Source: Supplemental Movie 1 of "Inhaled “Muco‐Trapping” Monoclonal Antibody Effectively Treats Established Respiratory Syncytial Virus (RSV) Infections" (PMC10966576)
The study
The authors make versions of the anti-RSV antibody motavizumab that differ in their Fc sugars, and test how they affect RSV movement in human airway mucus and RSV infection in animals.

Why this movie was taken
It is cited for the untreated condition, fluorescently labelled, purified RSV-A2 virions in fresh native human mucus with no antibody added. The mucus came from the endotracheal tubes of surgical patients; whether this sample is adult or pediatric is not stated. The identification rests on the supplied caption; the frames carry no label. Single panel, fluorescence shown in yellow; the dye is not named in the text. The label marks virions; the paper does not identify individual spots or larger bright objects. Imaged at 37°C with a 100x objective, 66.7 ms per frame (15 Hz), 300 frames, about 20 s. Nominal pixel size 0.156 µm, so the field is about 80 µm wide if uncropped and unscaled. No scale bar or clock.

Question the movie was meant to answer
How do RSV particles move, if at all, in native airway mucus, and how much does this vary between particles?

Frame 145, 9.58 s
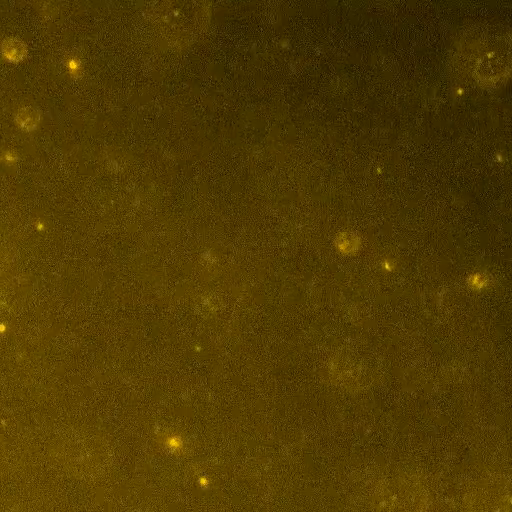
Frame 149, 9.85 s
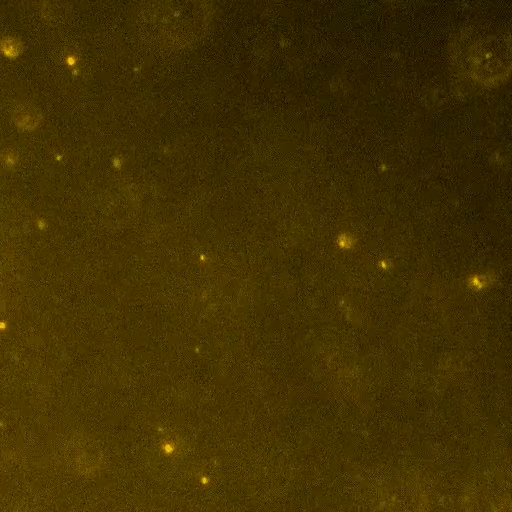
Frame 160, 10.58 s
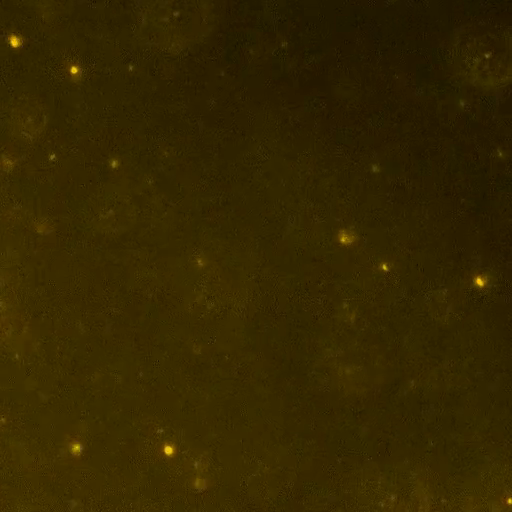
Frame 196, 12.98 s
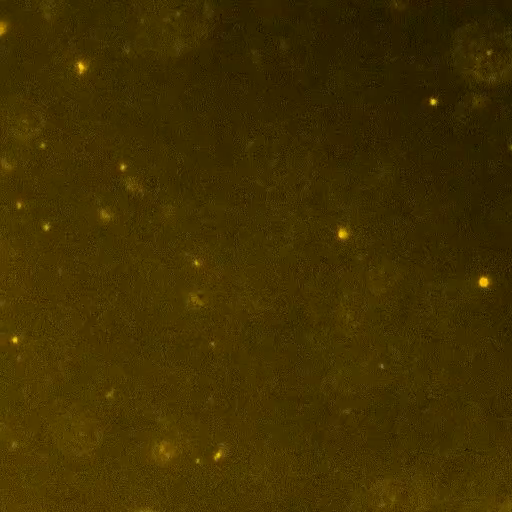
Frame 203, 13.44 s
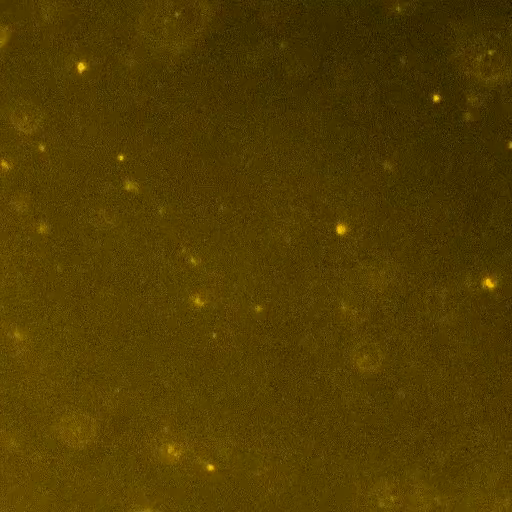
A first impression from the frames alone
The constellation of particles largely keeps its layout for about 10 s, hinting at confinement that the 2.5 s analysis misses. Seen: from about 9.6 s to the end, several separate left-side signals keep recurring in patches roughly 2-3.5 µm wide: a dim point in the upper left, a hazy mid-left body, and a compact point above that body. Their neighbours come and go. Inference: the summary finds only a modest rise in slowing up to 2.5 s (about 9- to 12-fold) and argues against tight cages. If the slowing increases further at 5-15 s, the mucus would act as a viscous fluid inside micrometre pockets and as a barrier between them. That would matter for whether virions cross before clearance. Selection is a serious concern, because only particles that stay near focus can be followed this long.

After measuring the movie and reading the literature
Lingering virus specks mostly match slow free diffusion
Of three fluorescent virus signals that seemed to hold their places in airway mucus for ten seconds, only one is a proven single particle and its patch is no smaller than random wandering gives; the long-followed particles as a group spread slightly less than free diffusion predicts, but micrometre-sized pockets are not shown.

The tests the pocket idea needs come first, because they went against it or could not be run. No lag of 10-15 s can be tested: at 7.5 s only 6-7 tracks remain. From 1 to 5 s, 11 bright tracks spread as free walks do (0.82 of linear against 0.83-0.84, p=0.43-0.48), and closed boxes 3 or 4 µm wide predict much less (0.52-0.60). Some choices do lean the other way: a looser linker gives 0.67 (n=14, p=0.045), and the median with dim tracks included gives p=0.03, while two other linker radii give p=0.11.

The observation itself is partly there. Of three named signals, one, the upper-left point, is a single unbroken track, wandering over 2.8 x 3.1 µm in 10.3 s. The compact mid-left point is three fragments, two overlapping in time, and the hazy body is seven. The layout as a whole is not kept: a neighbour moved 5.4 µm, and 3 of 27 long tracks went beyond 5 µm. Drift does not explain it.

The unbroken point's patch needs no pocket: a free walker of its mobility would cover a median 3.3 µm per axis (P=0.27).

What does stand is a group effect at shorter lags. Between 0.47 and 2.5 s the spread is 0.70 of linear in 17 bright tracks against 0.89 for matched free walks (p=0.015), and 0.61 against 0.86 in all 27. It holds at all four linker radii tried, but only 3 of 17 and 6 of 27 tracks are individually significant, and an earlier unmatched test with the looser linker was not significant (p=0.14). Free diffusers simulated through a focal slab and the same linker do not produce it, so focus loss alone is not the cause, although it favours slow particles. Some contribution from blurred bodies remains possible.

Movie 3 repeats this and continues to slow to 5 s (n=7 bright, p=0.005), but which sample it shows is not clear from the text. Movie 2, with trapping antibody, is nearly immobile, and the statistic detects it.

Mechanism is untested. The source paper reports variable mobility and a mobile trace of similar scale, but I found no MSD against lag. The nearest paper opened, PMC9217165, already classifies hindered and hopping motion in human airway mucus. What is left is one field of RSV with mild, known-type hindrance.

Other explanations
(1) Micrometre pockets with barriers, 12%. For: with looser linking (9 px) the 5 s/1 s ratio is 0.67 against 0.83, n=14, p=0.045; an all-brightness median is 0.63 against 0.86, p=0.03; to 2.5 s a 3-4 µm box fits as well as a power law; track 1119 looks bounded (0.24, p=0.027). Against: bright tracks at 5 s exclude closed boxes of 3-4 µm; 12 px and 4.5 px linking give p=0.11. A 6 µm or leaky pocket in a minority of particles is not excluded.
(2) Defocus or wrong-peak localisation inflating short-lag motion, 15%. For: the effect is weaker in bright re-localised tracks (0.70 against 0.61-0.63); an unmatched test with the 9 px linker was not significant (p=0.14 Movie 1, 0.058 Movie 3). Against: it survives brightness cut, wide-window centroids and duration-matched tests.
(3) Different particles passing through the same place: true in part for C and probably B; about 8% as the main account. Against: A is continuous.
(4) Uniform power-law subdiffusion (exponent 0.8): fits to 2.5 s (0.66 against 0.70), but predicts 0.63 at 5 s/1 s where bright tracks give 0.82 (P=0.96), so not favoured strongly either.
(5) Stage drift: rejected.

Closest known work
Nearest: PMC9217165 (passages opened): nanoparticles and influenza A in human airway mucus sorted into Brownian, hopping (alpha about 0.85) and fractional Brownian motion, with predicted crossing times. Same question and mucus; left as new here is only RSV in one field.
PMC10966576 (opened): same movie; mobility and its spread, no long-lag analysis.
PMC8941132 (passages opened): influenza A in human airway mucus, subdiffusive, tracked for at most 10 s because of focus loss; confinement analysed from trajectory diameter and network pore size (literature 100-500 nm).
PMC3928107 (passages opened): 1 µm beads in bronchial epithelial mucus follow one subdiffusive power law over 30 s; different probe.
PMC6764938 (passages opened): herpes virions in cervicovaginal mucus mostly freely diffusing or immobilised; treats focal-plane bias; different virus and mucus.
PMC3517622 (search listing only, not opened): pseudorabies virus in porcine respiratory mucus.

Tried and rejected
Drift, repeated frames, static optical objects. Pooled MSD/4t falls from 0.37 to 0.20 at 5 s and 0.13 at 10 s, but the contributing tracks fall from 159 to 26 to 7, so it was not accepted; a fixed cohort of 13 falls from 0.27 to about 0.18 by 3 s and then stays flat to 6.7 s. Per-track variance test: 8 of 30 at p<0.05, of which 3 are the excluded static ring-like object, leaving 5 of 27. Focus loss as sole cause. Linker radius, brightness and centroid method. Boxes of 3, 4, 6 µm and power laws 0.7, 0.8. Coarse tracking of B failed.

